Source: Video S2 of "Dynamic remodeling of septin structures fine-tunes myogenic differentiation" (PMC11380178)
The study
The authors examine the cytoskeletal protein Septin9 in mouse muscle precursor cells (C2C12 line and primary myoblasts), asking how it is expressed and arranged as the cells differentiate and fuse into multinucleated myotubes, and what depleting it does.

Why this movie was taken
To follow Septin9 in living cells at the fusion stage. The C2C12 cells carry a GFP tag on the C-terminus of endogenous Septin9 (CRISPR/Cas9 knock-in); no knockdown is stated for this movie. Single greyscale panel: brighter means more Septin9-GFP. There is no membrane, actin or nuclear marker. Spinning disk confocal, 40x air objective, one plane focused on the septin fibres (the companion plane is 0.5 µm higher). Imaging began 72 h after the switch to differentiation medium, one frame every 30 min; the printed clock (hours:minutes) runs from 00:00 to 16:00. Scale bar 10 µm.

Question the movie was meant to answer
How is Septin9 organised near the base of fusing muscle cells, does it differ between cells or cell regions, and does it change over time?

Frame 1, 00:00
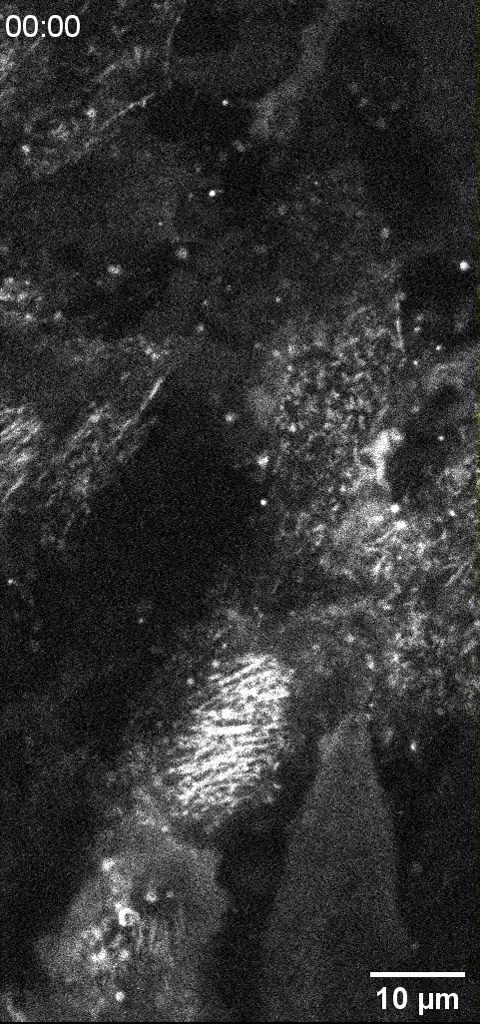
At 72 h in differentiation medium, C2C12 cells are expected to be leaving the migratory myoblast state, aligning and fusing into myotubes, which means rebuilding their cortex and cytoskeleton. Septin9 is one component of that scaffold. From other work, it joins other septins in rod-shaped oligomers that polymerise into filaments, often along actin bundles and on the inner face of the plasma membrane. The tag is on the endogenous protein, so the movie can show how native Septin9 assemblies persist, break down or rearrange over 16 h.

At the start, Septin9 is in several states side by side. One region holds a dense array of roughly parallel fibres, about 10 by 17 µm, ending quite sharply against dimmer surroundings. It could follow actin stress fibres or lie beneath a nucleus, but neither is labelled. The region above and beside it carries mostly puncta and short, mesh-like segments, while cells on the opposite side have finer fibres and a few long strands. A tapered neighbour shows only smooth signal, probably unassembled cytosolic Septin9, although its fibres could lie outside this plane. Another cell combines diffuse signal with short fibres, bright puncta and ring-like structures.

Without a membrane marker, I cannot tell which of these cells have already fused.

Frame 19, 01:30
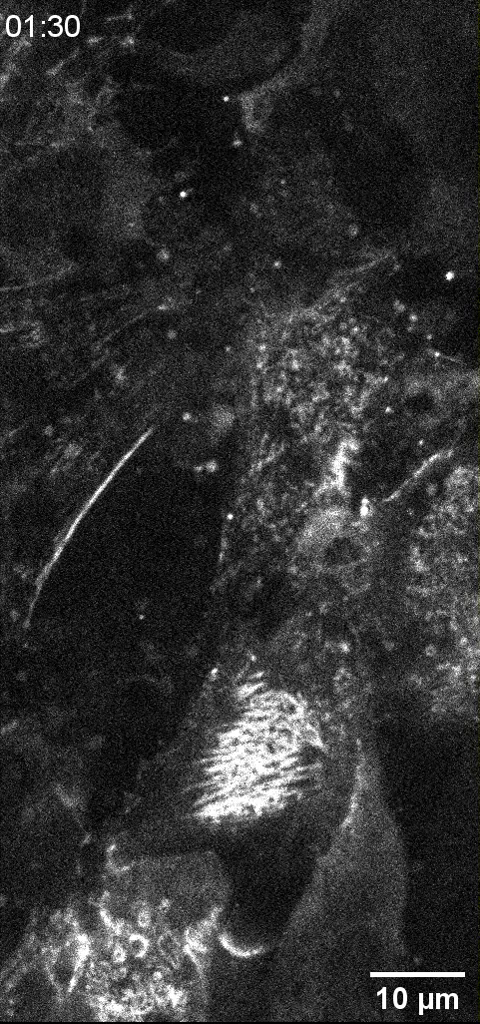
Septin9 is being reorganised differently in each cell, over tens of minutes. In the cell beside the large dark gap, many fine fibres fade while one strand strengthens by 01:00 into a smooth arc about 25 µm long. Septin9 has probably gathered on a contractile actin bundle along a concave free edge, though actin is unlabelled. By contrast, the dense parallel array persists in the same place, becoming more mesh-like at one corner. The companion plane 0.5 µm higher shows an oval, nucleus-sized septin cage directly above it at 01:30, so the array probably lies beneath a nucleus, as part of a perinuclear basket.

The cell with rings and puncta changes most: Septin9 brightens into an irregular mass at 00:30, then appears as rings up to about 2 µm wide and curved segments. In other cells septins that lose actin support form rings of only about 0.7 µm (PMC10009165), so these larger ones may instead coat vesicles or membrane folds. This cell also starts to bleb: a smooth rounded lobe swells from its side at 01:00 and Septin9 lines its rim as a crescent at 01:30, perhaps helping a new cortex pull the bleb back.

The tapered neighbour's smooth signal now has a strand along its border, which might belong to the adjoining cell. No fusion is identifiable.

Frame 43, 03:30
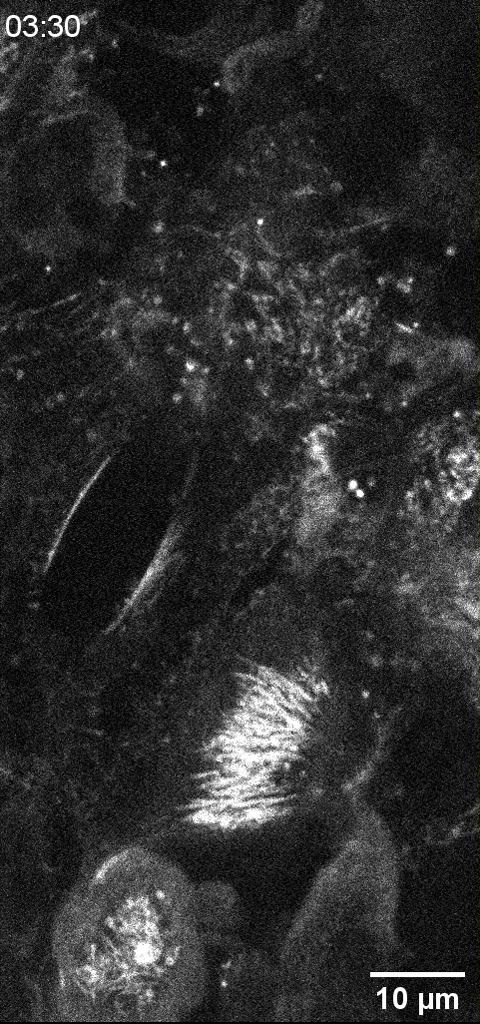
Cells bordering the dark gap are probably drawing in around it. It narrows from roughly 15 to 9 µm and its open lower end closes off, while Septin9 lines the opposite edge from about 02:00 and strengthens into a second arc by 03:00. The first arc shortens and dims. Paired arcs on concave margins strengthen the idea of contractile edge bundles, though actin remains unlabelled and a cell lying above this plane could also fill the gap.

The cell with rings rounds up: its Septin9 withdraws from the periphery into a central tangle amid smooth signal. A cortical arc forms from beads at 02:30 on the side facing the array, is smoother at 03:00, then shortens. Blebbing continues at its side: the crescent of 01:30 shrinks to a short bar by 02:30, and another smooth lobe stands out at 03:30. Rounding with repeated blebs suggests a strongly contractile cortex, perhaps retraction, detachment or stress, rather than identifiable fusion.

The dense array holds, its mesh-like corner resolving into fanned fibres. The tapered neighbour stays smooth as its tip reshapes, so adjacent cells retain different assembly states.

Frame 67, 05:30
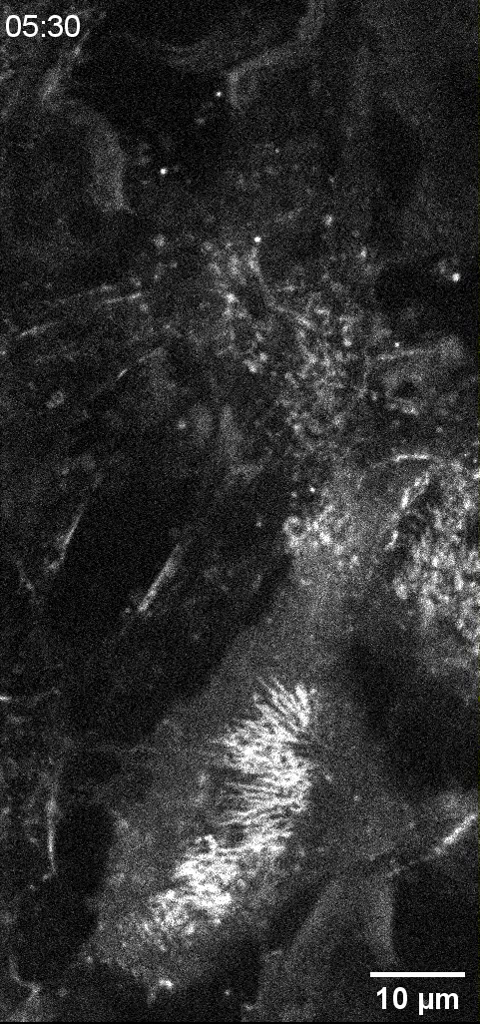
The rounded cell has probably fused with the cell holding the dense array, making this the clearest candidate fusion so far. Between 03:30 and 04:00 the rounded outline and the dark space between the cells disappear. Above background, smooth signal in the rounded cell falls by about a quarter while signal beside the array roughly doubles, as expected if soluble Septin9 mixed through an open pore. In the companion plane 0.5 µm higher, the septin cage above the array loosens at the same time and one smooth cytoplasm spans both cells by 05:00. That makes the earlier rounding and blebbing look more like a prelude to fusion than detachment, although spreading and overlap could mimic it without a membrane marker.

The assembled Septin9 merges more slowly. The incoming tangle spreads and becomes short, partly aligned fibres by 04:30 to 05:00. A mesh then bridges to the older array, and by 05:30 they form one band over 30 µm long. Filaments are therefore probably remodelled and joined rather than dissolved at fusion.

Septin9 briefly lines the array cell's upper border at 04:00, then clears. Smooth cytoplasm also spreads over the tapered neighbour's tip at 04:00, with puncta beyond it that give way to a thick Septin9 strand by 05:00. The gap arcs fade further, while the tapered cell's body remains distinct.

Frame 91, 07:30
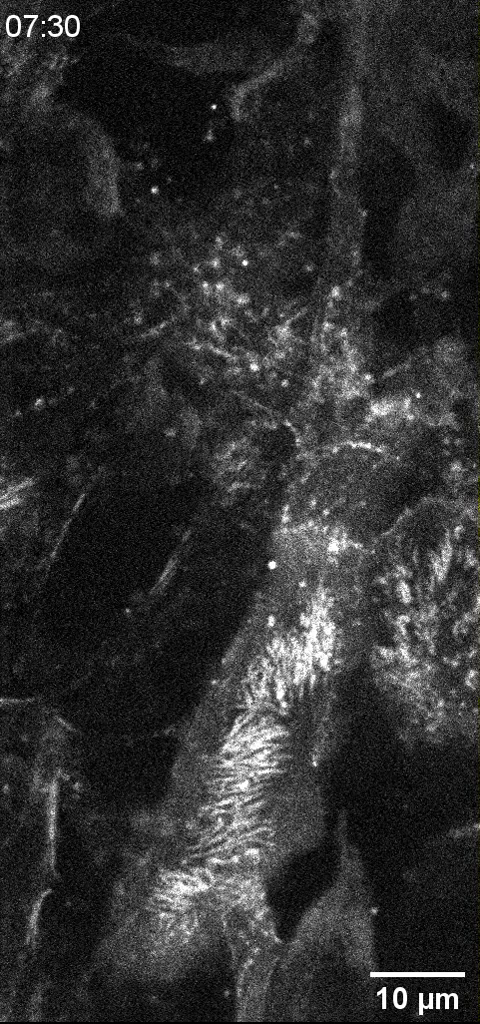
The merged cell is elongating and narrowing, as expected of a young myotube, and its Septin9 array grows with it. From 06:30 the margin facing the tapered neighbour draws in, and by 07:30 dark space separates the two cells except near the lower end. The septin band advances up the cell, lengthening from about 32 to 41 µm; its area rises too, so Septin9 was probably added rather than simply stretched.

The fibres fan around a small clear spot at 06:00, which fills by 06:30. By 07:30 the upper part of the band has swung lengthwise, while the middle and lower parts are still a ladder of ribs across the cell's long axis, the crosswise orientation this array has had since 00:00. That long persistence weakens a simple stress-fibre template, since such bundles usually run lengthwise. The ribs might instead follow membrane curvature or folds beneath the nucleus, but neither is labelled.

The adjacent cell independently converts rings and puncta into short fibres, so ordered assembly is not unique to the merged cell.

Above, smooth signal extends through the neck, and a Septin9 arc crosses it from 07:00: a cell border or cortical bundle, but not evidence of another fusion.

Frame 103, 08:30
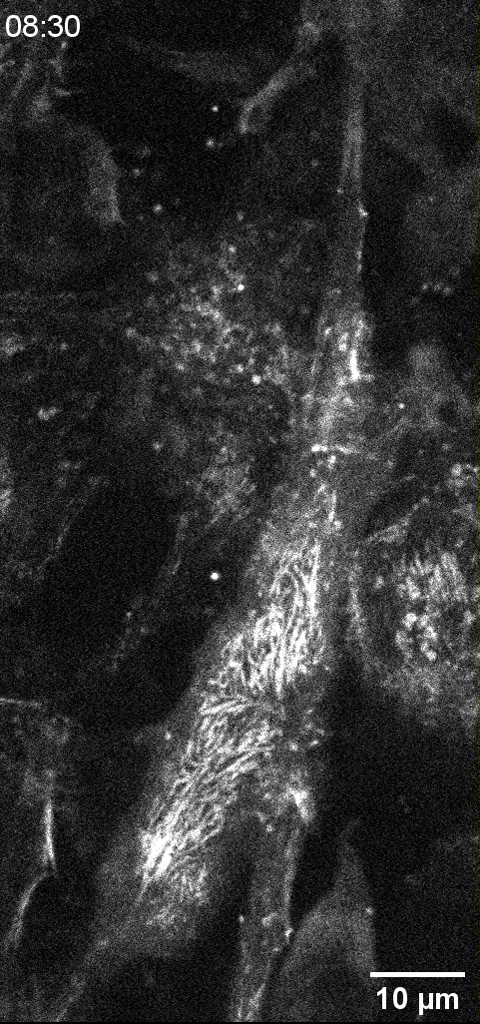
The merged cell is probably pulling its Septin9 fibres into line with its own axis as it elongates. The crosswise order, in place for over seven hours, gives way within about one: the lowest ribs tilt by 08:00, following the upper block, and by 08:30 most lower fibres are longer, oblique to lengthwise and converge on a bright focus near the lower end. The middle turns last, so only a short crosswise seam still separates the lower fibres from the upper, already lengthwise block. Filaments could have rotated under tension or been rebuilt along new actin bundles; frames 30 min apart cannot separate these. A stress-fibre template is now easier to accept, at least for the new orientation.

The margin facing the tapered neighbour retracts. Septin9 lines this concave edge at 08:00, and by 08:30 a slender process remains with a bright patch at its base, again suggesting a contractile edge bundle.

The adjacent cell goes the other way: its short fibres become a compact cluster of rings and puncta, so its ordered state was reversible. In the neck, the crossing arc breaks into irregular strands, then shortens as the neck narrows, favouring a remodelling cortical bundle over a fixed border.

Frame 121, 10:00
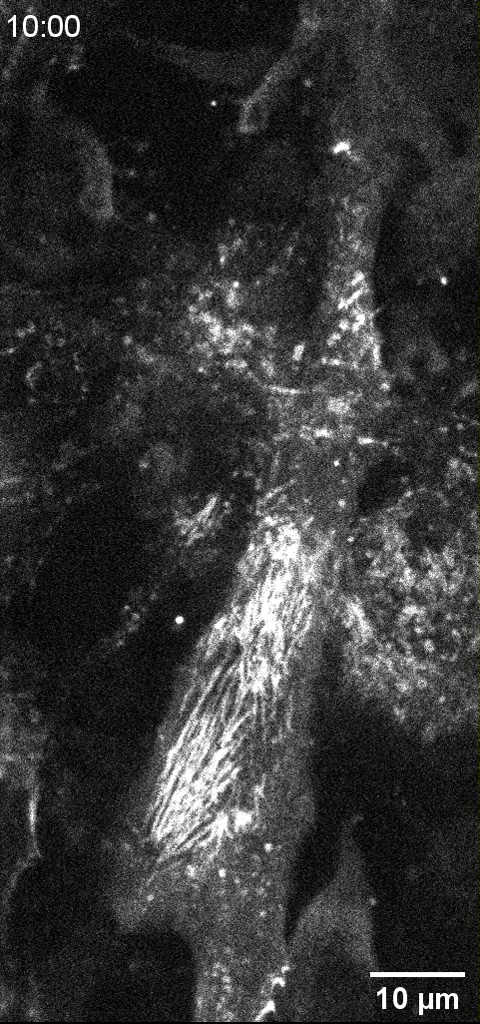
The merged cell has completed the alignment of its Septin9 array, consistent with a young myotube settling on one axis of tension. The crosswise seam is gone by 09:00, and by 09:30 the lower block is a set of straight, separated fibres, many over 10 µm long. The array still spans just under 40 µm, so Septin9 has been reordered and probably bundled within it, perhaps along actin cables. The cytoplasm alongside stays smooth, with passing bright puncta, so assembly remains regional.

The cell's lower end is redirected: its outer tail retracts to a blunt corner, while smooth signal fills the notch beside the slender process, which then widens. That process was therefore not just a retraction remnant; it becomes the main extension, unless it belongs to another cell now joining.

The upper extension changes from a spike to a blunt column. Septin9 caps its tip at 09:30, perhaps sensing curvature, then shrinks. Neck arcs re-form and fragment. The adjacent cell's ring cluster disperses into a broad mesh.

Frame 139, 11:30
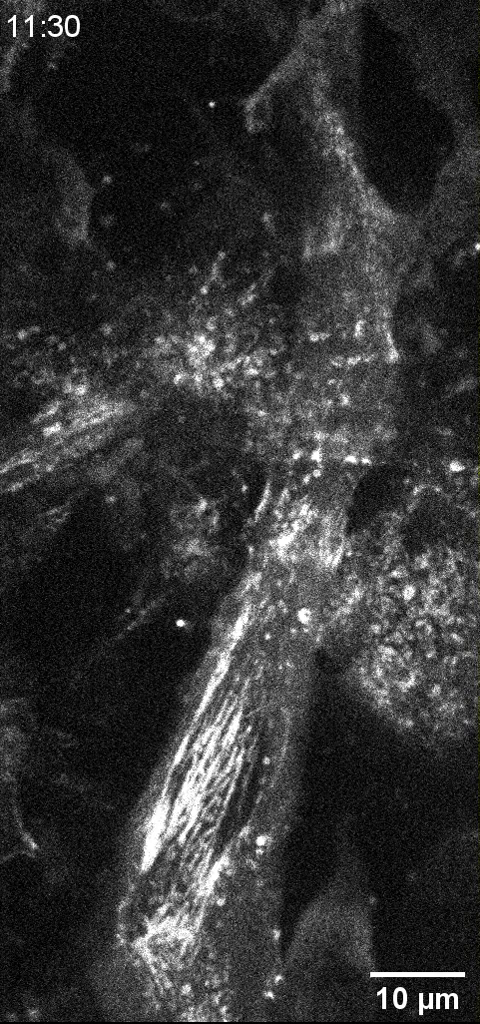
The merged cell thins its aligned Septin9 array at one end while extending it at the other, so 10:00 was not the settled endpoint I suggested. From 11:00 fibres clear from the inner part of the upper half, leaving smooth signal and an isolated mesh near the neck, but a marginal bundle still runs up that side. The remaining fibres gather into fewer, thicker bundles by 11:30, especially along this outer margin. Below them, a tangle appears at 11:00 and reaches about 10 µm beyond the old array by 11:30 as that end broadens. Local disassembly and reassembly are likely, though sliding or a tilt out of focus could contribute; in the companion plane 0.5 µm higher no matching fibres appear over the cleared area, which argues against a simple shift upward.

The upper extension broadens from a column into a smooth sheet, and its tip cap disappears. By 11:30 it meets the cell above, with Septin9 lining the margin of a newly opened gap; contact or overlap is clear, fusion is not.

To one side, another cell's puncta and rings give way to parallel fibres, perhaps newly assembled, while the adjacent cell's mesh returns to rings and clumps. Septin9 remodelling remains cell-specific.

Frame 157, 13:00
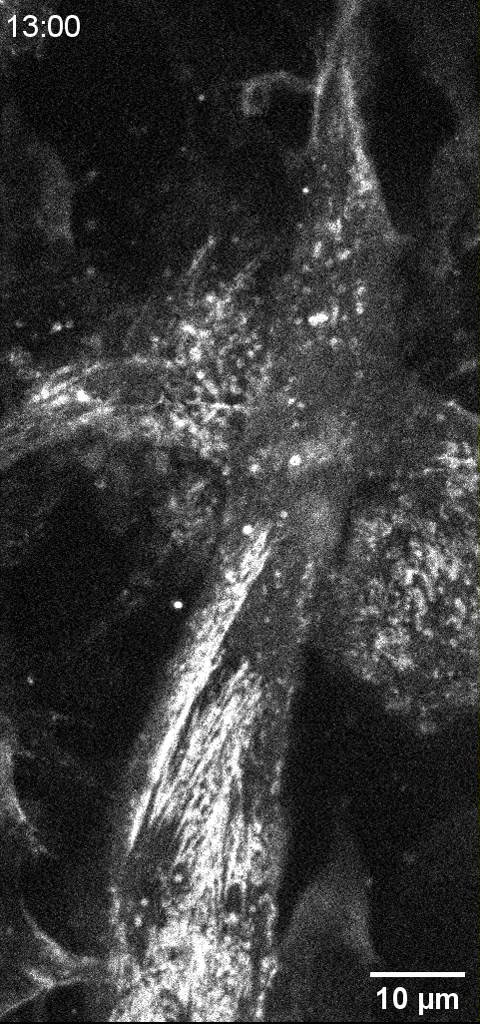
The merged cell divides its Septin9 array into two lengthwise tracts. The inner upper half is emptiest at 12:00 to 12:30, but the marginal bundle extends to the neck by 12:00, thickens into a band by 12:30 and reaches about 37 µm by 13:00. A septin-poor slit separates this band from a shorter inner block, which meets a growing mesh at the lower end. Local polymerisation and bundling probably contribute, perhaps along actin cables, though sliding or refocusing could too. The companion plane shows a nucleus-shaped, signal-poor oval above the array, so it still lies beneath a nucleus.

At the neck, a crosswise row of puncta becomes a brighter band at 12:30, then disperses, leaving continuous smooth signal by 13:00 as the upper sheet narrows into a taper. However, in the companion plane a thin dark seam still sets the merged cell off from a Septin9-rich wedge above it at 12:00. Overlap is therefore at least as likely as a second fusion.

The adjacent cell draws back at 12:30, then closes up again, still divided from the merged cell by a thin dark seam. Its rings become short, curved segments. Near the lower end, a Septin9-lined process reaches the merged cell by 13:00: contact, not demonstrated fusion.

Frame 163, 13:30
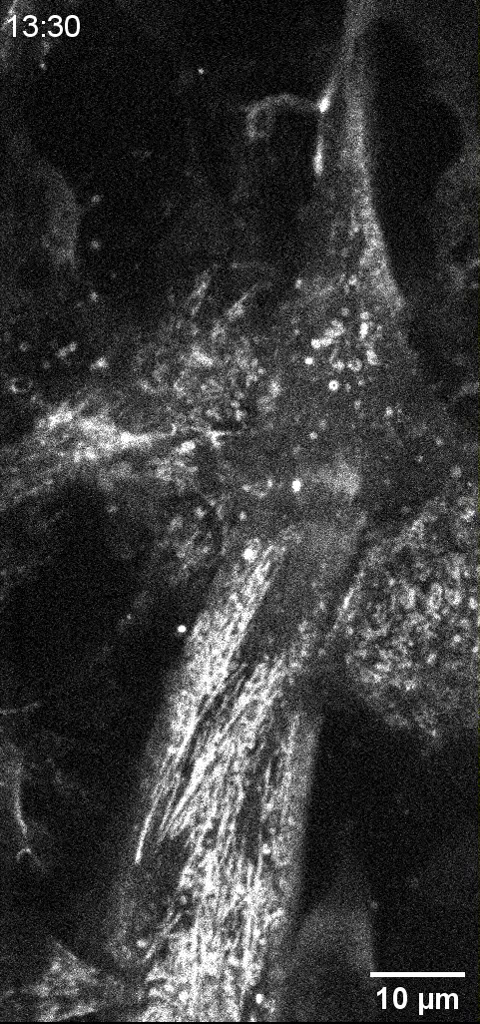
The merged cell loosens its two Septin9 tracts into a more continuous lengthwise network, so the separation at 13:00 was short-lived. The thick marginal bundle splays into finer strands, the inner block extends toward the neck and narrows the septin-poor slit, and thin fibres appear in the formerly sparse cytoplasm near the opposite margin as that edge spreads outward by about 2 µm. The lower mesh also gains lengthwise fibres. Unbundling plus local assembly probably explains this better than sliding, although a small focus change could expose different fibres.

In the upper region, puncta become clustered rings about 1 µm wide while strands in the taper fade into smoother signal. This shows that ring and fibre states still coexist along a cytoplasm that looks continuous; the rings could be septin assemblies or vesicle coats.

The adjacent cell regains rings, and a fine strand now lies along its border with the merged cell. The parallel fibres in the side cell collapse into a compact tangle. Near the lower end, the upper side of the process broadens into a mesh and a dim seam remains, giving no support for fusion there; its lower side has moved out of view with a shift of the field.

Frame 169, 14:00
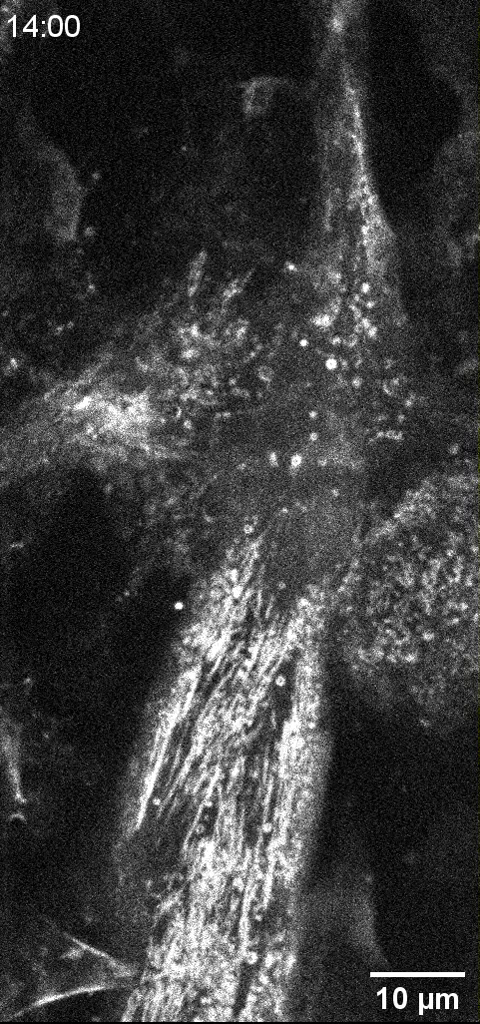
The merged cell extends Septin9 assembly across its width, filling most of the remaining septin-poor cytoplasm. Along the margin facing the adjacent cell, sparse thin fibres become a dense lengthwise band as that edge shifts outward by about 2 µm. Fine oblique fibres further fill the slit between the older tracts, while a strong bundle persists on the outer margin. Local assembly probably contributes, perhaps on actin cables under lengthwise tension, although spreading or a slight tilt could bring more basal fibres into focus. Rings about 1 µm wide lie in gaps between fibres, so both forms coexist even within the array.

In the upper taper, a lengthwise strand returns as the ring cluster below disperses into scattered puncta. The side cell's tangle loosens, and the adjacent cell's rings give way to finer puncta.

Near the lower end, the process has two sharp Septin9-lined edges converging on the merged cell. The upper one replaces the mesh of 13:30; the lower one was out of view then, so its change is unknown. This suggests a tensed contact, again without evidence of fusion.

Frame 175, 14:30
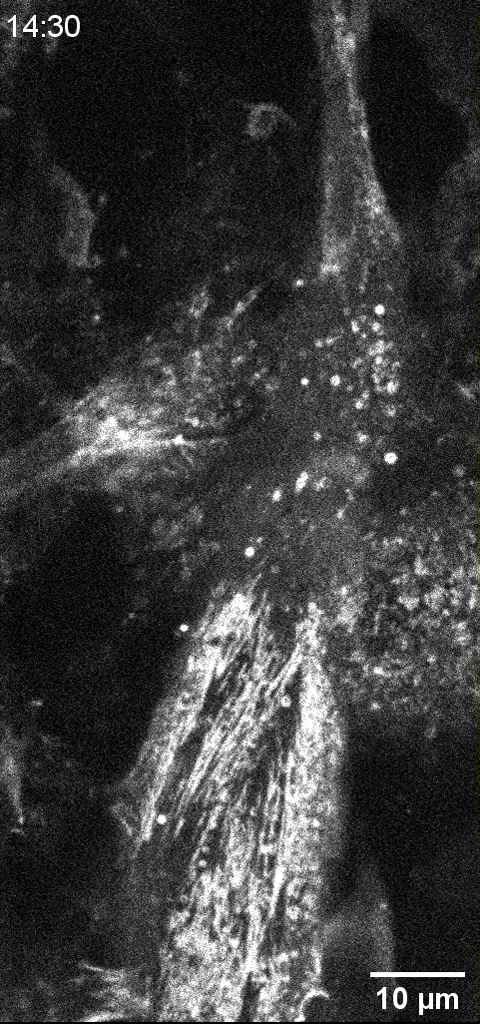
The merged cell now bundles part of its Septin9 network while spreading another part into a dense mesh, so the even filling seen at 14:00 was temporary. Inside the array, fine strands sharpen into oblique bundles converging near the adjacent cell, and septin-poor slits reopen between them. Beside these, the newer marginal band loses most of its resolvable fibres and becomes a dense, fine-grained sheet as that edge bulges outward by about 1 µm. Tension along actin cables probably favours bundling, while the margin may carry a membrane-associated meshwork. A small tilt could also bring more of that edge into focus.

The array's upper end withdraws about 4 µm from the neck, where smooth signal and puncta remain. In the taper the lengthwise strand fades again, with ring-like puncta clustered below its base.

The side cell's tangle draws out a straight strand about 10 µm long. Near the lower end, the process still reaches toward the merged cell. Its upper Septin9 edge dims to short ragged fibres, perhaps as local tension eases, but its lower edge lies out of view after a shift of the field, so a release of the contact cannot be inferred.

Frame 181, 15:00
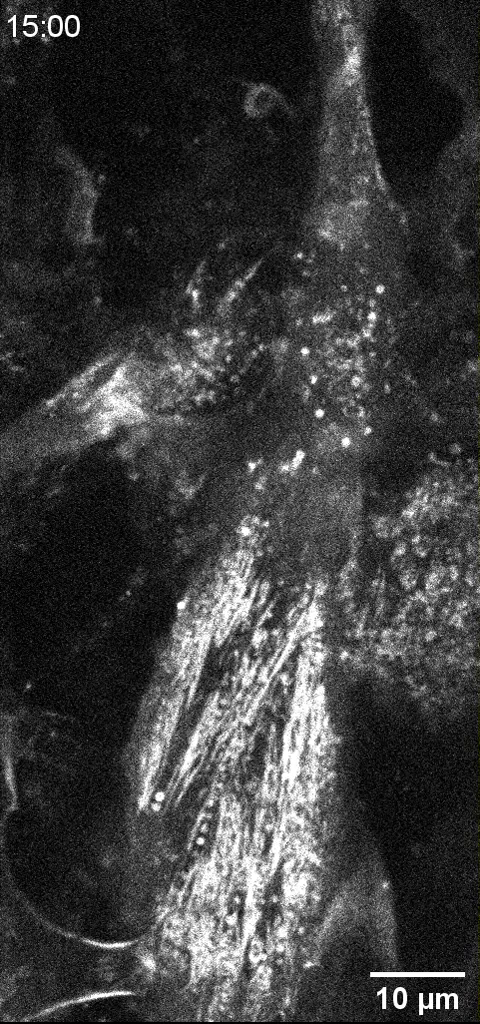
The merged cell converts its newest Septin9 sheet into lengthwise bundles. Along the margin facing the adjacent cell, the fine-grained meshwork of 14:30 resolves into bright parallel fibres while the edge itself holds its position. Meshwork and bundles are therefore probably interconvertible within half an hour, perhaps as filaments gather on tensed actin cables, though a small tilt could also reveal fibres beneath a membrane-associated layer. On the outer margin, the array regrows about 3 µm toward the neck, largely undoing its last withdrawal, while rings persist between fibres lower down.

In the companion plane 0.5 µm higher, three nucleus-shaped, signal-poor ovals now lie in a row above this one array. The cell therefore looks multinucleate, the strongest support yet that it is a myotube formed by fusion, although the ovals are not labelled and two of them came into view from the lower end.

Near the lower end, the process has two smooth, concave, Septin9-lined edges, one nearly 20 µm long, converging on the merged cell. The contact persists under tension, still without evidence of fusion.

The side cell loses its straight strand to a bright fan of fibres with puncta, while the adjacent cell's puncta become clearer rings.

